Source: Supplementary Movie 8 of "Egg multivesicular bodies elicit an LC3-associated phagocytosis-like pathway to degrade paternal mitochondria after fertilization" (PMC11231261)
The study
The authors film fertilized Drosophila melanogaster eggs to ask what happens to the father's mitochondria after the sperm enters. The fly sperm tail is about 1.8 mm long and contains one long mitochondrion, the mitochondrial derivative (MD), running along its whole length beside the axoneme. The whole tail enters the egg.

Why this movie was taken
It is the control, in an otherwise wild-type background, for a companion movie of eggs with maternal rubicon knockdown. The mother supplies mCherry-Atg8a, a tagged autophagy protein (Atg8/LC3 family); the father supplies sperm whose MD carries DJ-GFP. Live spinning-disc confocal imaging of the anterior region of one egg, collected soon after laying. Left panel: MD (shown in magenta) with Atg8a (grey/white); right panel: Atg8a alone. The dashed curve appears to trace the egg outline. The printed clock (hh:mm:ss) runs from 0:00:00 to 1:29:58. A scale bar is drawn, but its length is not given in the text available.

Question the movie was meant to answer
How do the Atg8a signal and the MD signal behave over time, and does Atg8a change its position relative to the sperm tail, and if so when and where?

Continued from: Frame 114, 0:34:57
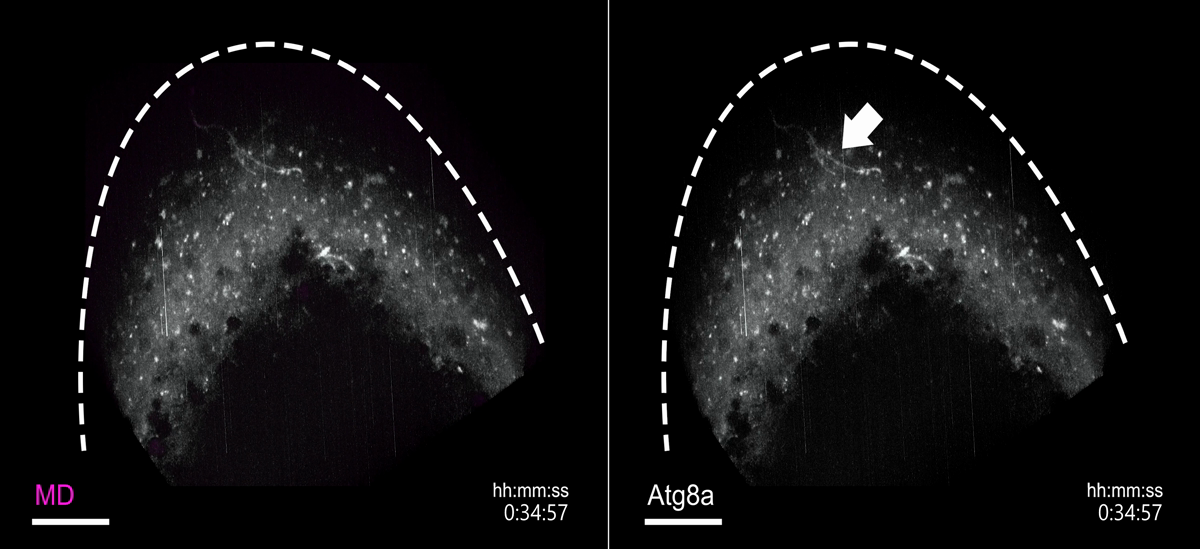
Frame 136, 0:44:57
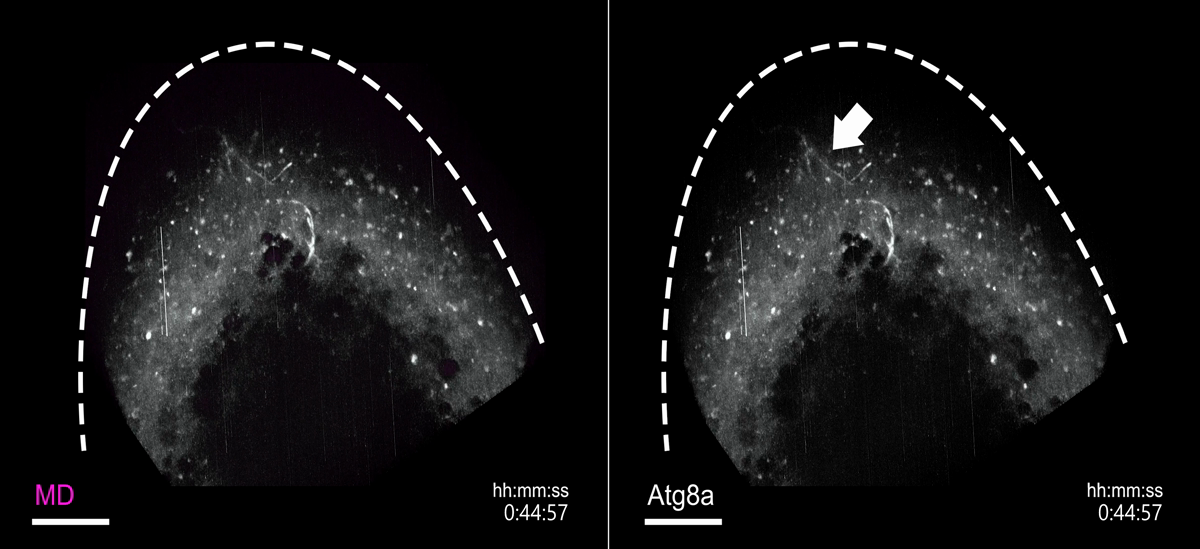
The egg now holds long Atg8a-coated lengths of paternal tail at two depths, with no clear DJ-GFP on either. In the first five minutes, the bright patch at the yolk border gave way to a long arc, partly double-stranded and ending in a small loop inside the yolk. By 0:44:57 the arc is more bent, and its loop is no longer visible, perhaps shaded by shifting yolk bodies. So much Atg8a-marked filament appearing so quickly suggests that flow turned already coated tail into the imaged depth, although further recruitment could contribute. The earlier bright block was therefore probably a foreshortened or partly focused length, not necessarily a dense clump.

Near the arrow, the beaded stretch has become a straight arm meeting its neighbour at a sharp angle, which persists for five minutes. A stiff tail buckling at a weakened point could do this, as could two crossing strands; a break is not shown. Many Atg8a puncta still lie off the tail, so recruitment remains selective.

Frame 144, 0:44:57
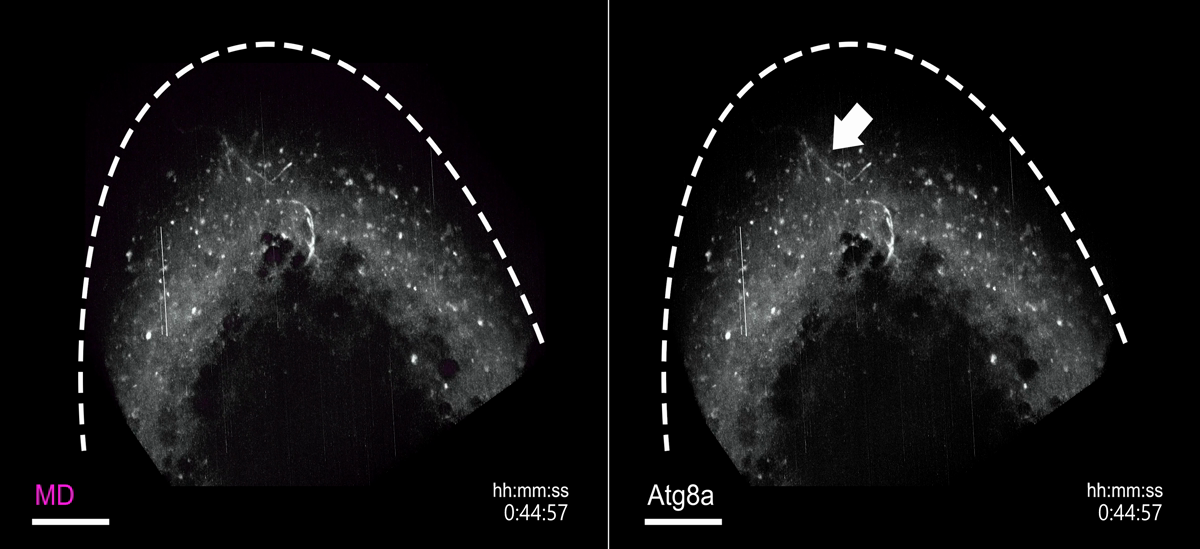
The egg shows no new biology here: the clock stays at 0:44:57, and both Atg8a-marked filaments, the free puncta and the yolk bodies hold still, so the pause says nothing about how stable the coat is.

The held view does show how maternal Atg8a is distributed. The arc beside the yolk opens into two closely spaced lines along its middle and rejoins into one bright line toward the yolk. This could be two lengths of folded tail lying side by side, or Atg8a-bearing membrane on both sides of a swollen or loosened stretch of tail. A thin sperm tail would probably be too narrow to show its two edges separately, so folding seems likelier. Near the arrow, Atg8a is fainter and frayed-looking, with the sharply angled arm brighter than its neighbour. Neither filament shows clear DJ-GFP, so Atg8a-marked structure outlasts the detectable mitochondrial signal, but whether the mitochondrion's contents have been digested remains open.

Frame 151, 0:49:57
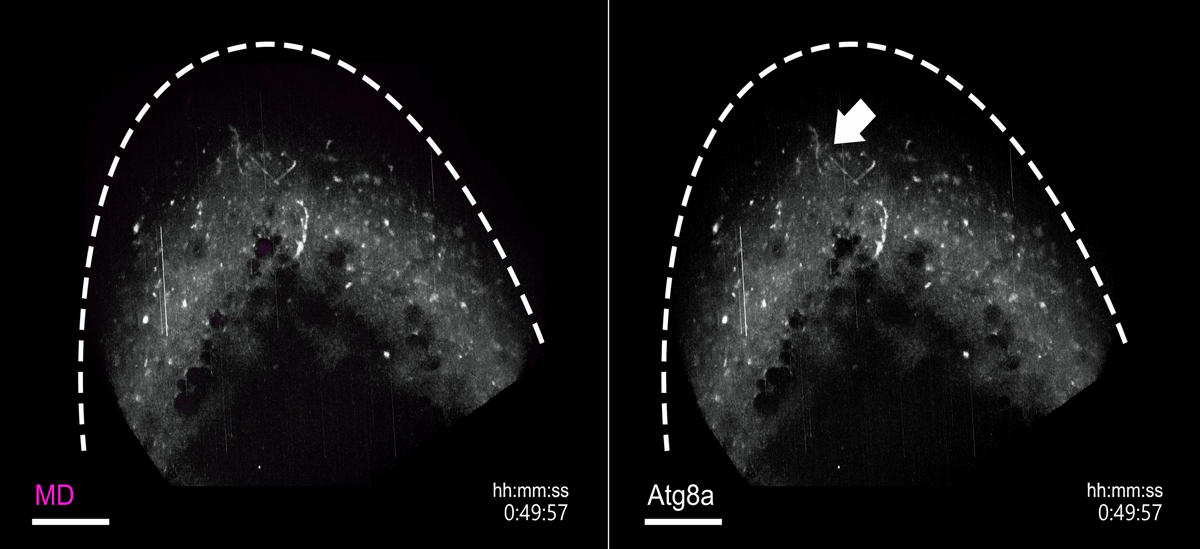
The egg keeps Atg8a on both stretches of paternal tail, but the pieces now look more separate. Near the arrow, the sharply angled strand has held almost the same shape and place for ten minutes while free puncta around it rearranged. That favours one stiff, kinked filament over two strands crossing by chance. It no longer visibly joins its upright, wavy neighbour. The egg may have broken the tail here, or the linking stretch may have tilted out of the imaged depth or lost Atg8a.

Beside the yolk, the arc has lost its anterior end and most of its two-stranded look, leaving a shorter, knobbly line with a thick, bright end. Coated tail crumpling or clumping could produce this, but yolk bodies have also shifted, so flow may simply have tilted it. A few short, elongated Atg8a bodies now lie elsewhere; calling them tail fragments would be a guess. DJ-GFP remains undetectable on both stretches, so Atg8a continues to outlast it.

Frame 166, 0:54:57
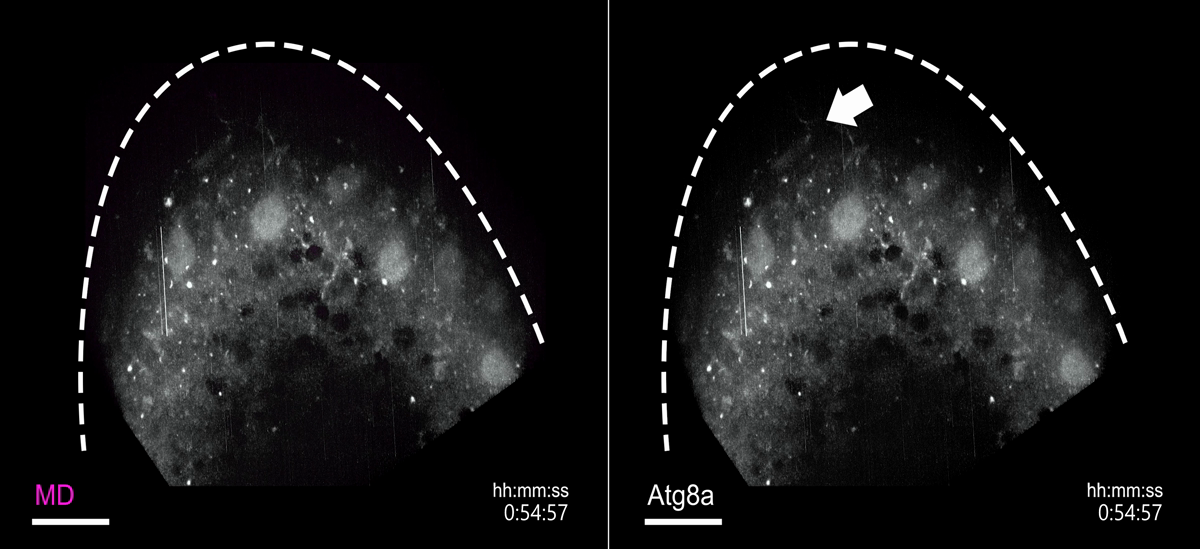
The egg has probably moved on to cleavage divisions while still carrying Atg8a-marked tail. Several large, smooth-edged patches of diffuse Atg8a now sit at intervals through the peripheral cytoplasm, where none was visible five minutes earlier. Their size and spacing suit early nuclei or their spindle regions: fly embryos divide synchronously and spread nuclei through the egg at about this stage. A small protein like Atg8a could enter nuclei from its soluble pool, so these patches need not be autophagic. No DNA marker confirms this, and flow may also have brought them into the imaged depth.

The yolk border has broken up into scattered bodies, which fits strong cytoplasmic movement. The tail changed with it: the kinked strand has gone, leaving faint wisps near the arrow, and among the yolk bodies a thin, branched, ragged filament lies where the thick arc was. Fragmentation is possible, but refolding or a new depth explains it equally well. DJ-GFP remains undetectable on it.

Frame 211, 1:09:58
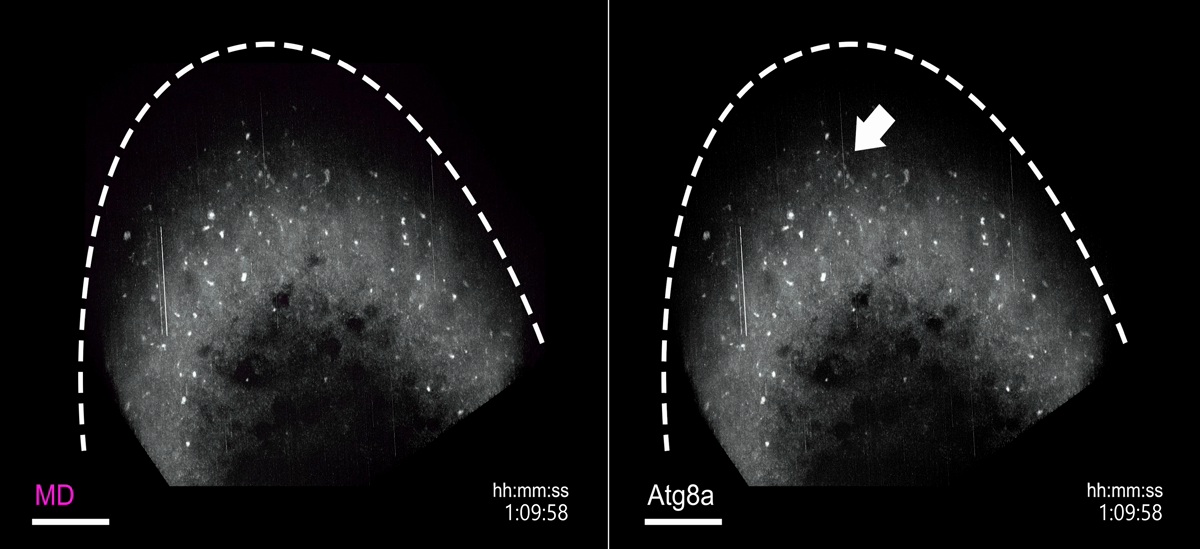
The egg still carries Atg8a-marked tail, but it now looks beaded and then broken into pieces. At 0:59:58 a dotted filament and a short curved strand lay near the anterior; by 1:04:58 a long beaded line ran from there toward the yolk. That line is now gone, leaving a small hook, faint short bits and scattered dots. Beading followed by short pieces fits a coated tail fragmenting, though cytoplasmic flow could have carried the rest out of the imaged depth. Indeed, the filament's return shows that the wisps at 0:54:57 were partly a depth effect rather than the last of the tail. DJ-GFP stays undetectable on it.

The diffuse Atg8a patches faded by 0:59:58, returned smaller and paler at 1:04:58, and are absent again. Such coming and going supports synchronous nuclear cycles, with soluble Atg8a probably entering and leaving nuclear or spindle regions, but five-minute sampling and shifting depth leave this unproven. Many free puncta remain, some elongated; whether any are tail fragments is a guess.

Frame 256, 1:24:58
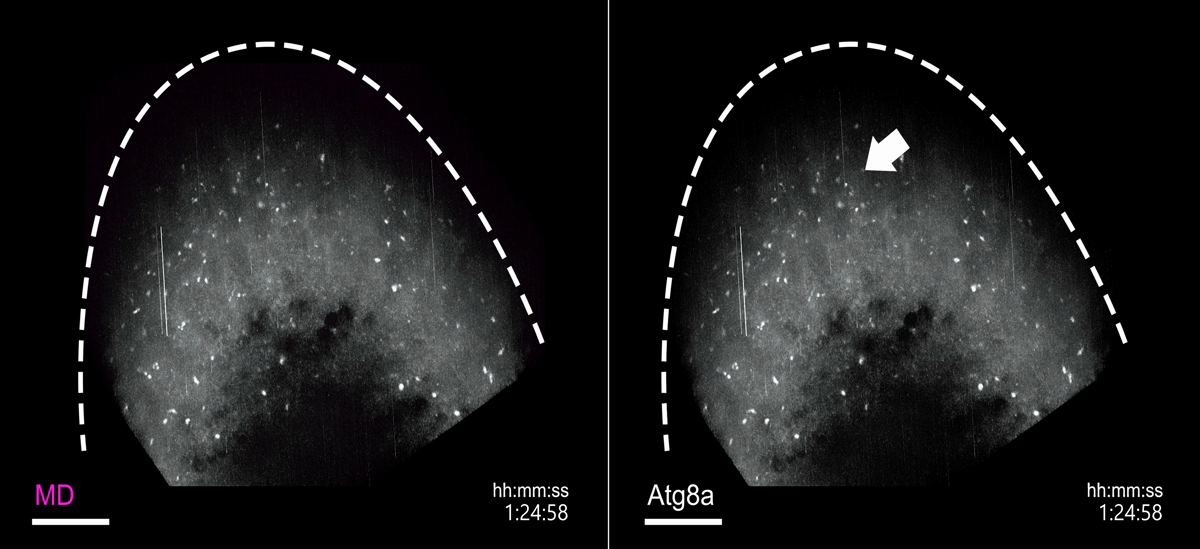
The egg now shows only short remnants of Atg8a-marked tail, and by 1:24:58 none I can clearly recognise. At 1:14:58 the small hook reappeared as a larger, open arch with a short rod beside the arrow; five minutes later only a ragged rod remained, and now the area holds scattered dots and small clumps. The arch means the earlier hook was probably a partly visible length, not a fragment. The sequence fits a coated tail breaking into vesicle-sized pieces, but pieces leaving the imaged depth would look similar, and no dot can be traced to the filament. DJ-GFP remains undetectable, so complete digestion cannot be read from its absence.

The diffuse Atg8a patches also returned at 1:14:58, then vanished. Appearances near 0:55, 1:05 and 1:15 suit the roughly ten-minute early nuclear cycles known in flies, strengthening that reading, although their absence since could reflect cycle phase, nuclear migration or depth. Many free Atg8a puncta persist.

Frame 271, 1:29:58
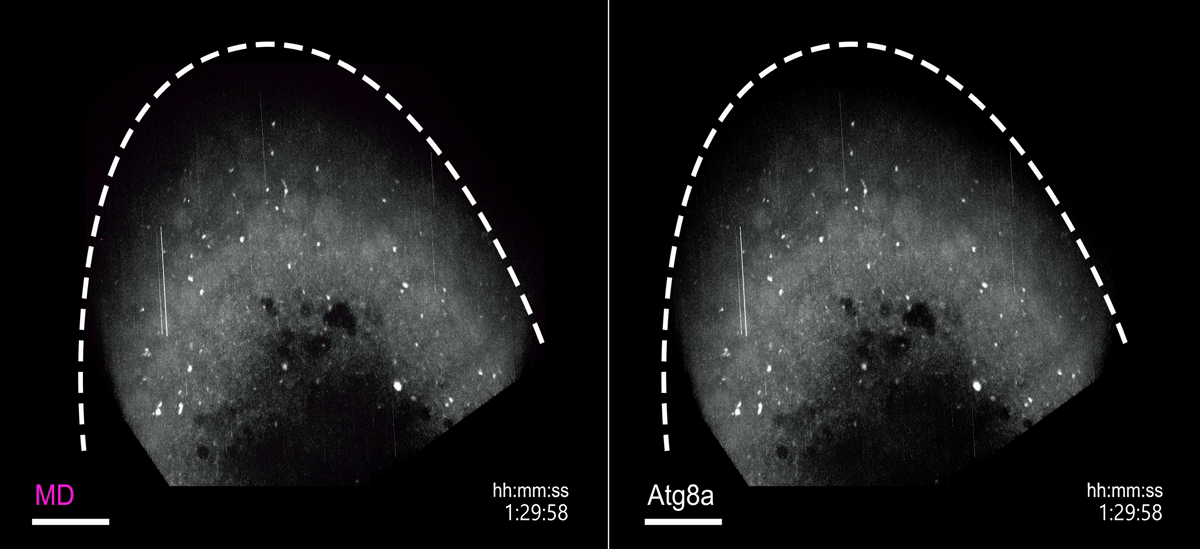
The egg ends the movie with no long Atg8a-coated tail and no detectable DJ-GFP in this view. Near the anterior, one short, bent Atg8a body lies among scattered puncta; it could be a last tail fragment or an elongated vesicle.

Free Atg8a puncta have become slightly sparser, ending a decline that has left less than half the number counted at the start, although the diffuse Atg8a pool has stayed about as bright. Vesicle fusion, turnover or consumption could each thin them out, and movement out of depth may contribute, since the yolk bodies have rearranged too. Several pale, round Atg8a patches have returned in the peripheral cytoplasm, smaller and closer together than those of 0:54:57. That would fit nuclei or spindle regions that have multiplied, but they are faint and no DNA marker confirms it.

Overall, maternal Atg8a joined the tail locally by 0:14:57, perhaps already at 0:09:57, spread along it by 0:29:57, and outlasted DJ-GFP before the filament became beaded and disappeared. This fits progressive marking and dismantling, but complete degradation, and any need for Rubicon, cannot be judged from this control alone.

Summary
A fertilized fly egg takes in the whole sperm tail and must dispose of its giant mitochondrion; earlier work implicates maternal endocytic vesicles and autophagy proteins. At 0:00 this egg held the mitochondrial derivative as smooth, folded strands, while maternal Atg8a formed a diffuse pool and scattered puncta. The visible mitochondrial length then fell steadily, by more than half by 0:14:57, as the tail refolded, left the imaged depth or began to lose DJ-GFP. Atg8a formed a faint, doubtful band beside a small hook at 0:09:57 and a clear short line along the hook at 0:14:57. More than nine tenths of the remaining DJ-GFP area went by 0:19:57, mostly along strands that kept their courses, so loss from the mitochondrion is likelier than movement alone. The Atg8a-marked hook faded more gradually, roughly halving between 0:14:57 and 0:19:57 and nearing background by 0:29:57, when a long Atg8a line ran from it. Atg8a-marked filaments brightened, bent and kinked between 0:35 and 0:50, then appeared ragged or beaded around 0:55–1:05. Only short remnants were recognisable after about 1:10, and by 1:29:58 no long filament remained. Free puncta fell to less than half their starting number. This sequence suggests local marking, spread, loss of mitochondrial signal and probable fragmentation, although pieces may also have left the imaged depth.

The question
Largely answered. Atg8a does change position: it is dispersed at 0:00 (arrowed puncta), possibly touches the upper strand near the anterior at 0:09:57, forms a clear tail-shaped line there at 0:14:57, and runs along a much longer stretch at 0:29:57. It remains on filaments near the anterior and beside the yolk at 0:49:57, but on no long filament by 1:29:58. DJ-GFP is strong at 0:14:57 and nearly undetectable by 0:29:57, so Atg8a outlasts it. In the companion rubicon-knockdown egg, DJ-GFP strands stay bright past 1:05 and Atg8a gathers conspicuously only from about 0:50, in thick clumps. That makes bleaching an unlikely main cause here and suggests that Rubicon speeds both events, though this compares one egg with one egg. Less clear are whether puncta themselves move onto the tail, how much DJ-GFP loss is digestion rather than acid quenching, and whether the filament is destroyed.

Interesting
First, Atg8a appears on one stretch while brighter strands lack a clear line, yet those unmarked strands lose their DJ-GFP at least as fast. Visible Atg8a recruitment may therefore be local and not required for mitochondrial loss along every length; other maternal membranes may act there. Confidence is moderate. Fast volumetric imaging with Rubicon, endosomal and membrane-damage markers could test this.

Second, Atg8a-marked filament persists after DJ-GFP disappears, quite securely where the hook was followed. Acidification may quench GFP before the structure is dismantled, or its contents may already be digested. An acid-stable paternal mitochondrial tag, an axoneme marker and correlative electron microscopy would separate these.

Third, large diffuse Atg8a patches appeared near 0:55, 1:05 and 1:15, disappearing in the samples between, and returned smaller and paler at 1:29:58. Similar patches come, go and become more numerous in the knockdown egg, so they are probably unrelated to the tail. Soluble Atg8a may enter nuclei or spindle regions during the early synchronous cycles, which last under ten minutes [PMC3616919]. Confidence is moderate, given five-minute sampling. Co-imaging a histone marker with wild-type and lipidation-defective Atg8a every 30 seconds would test it.

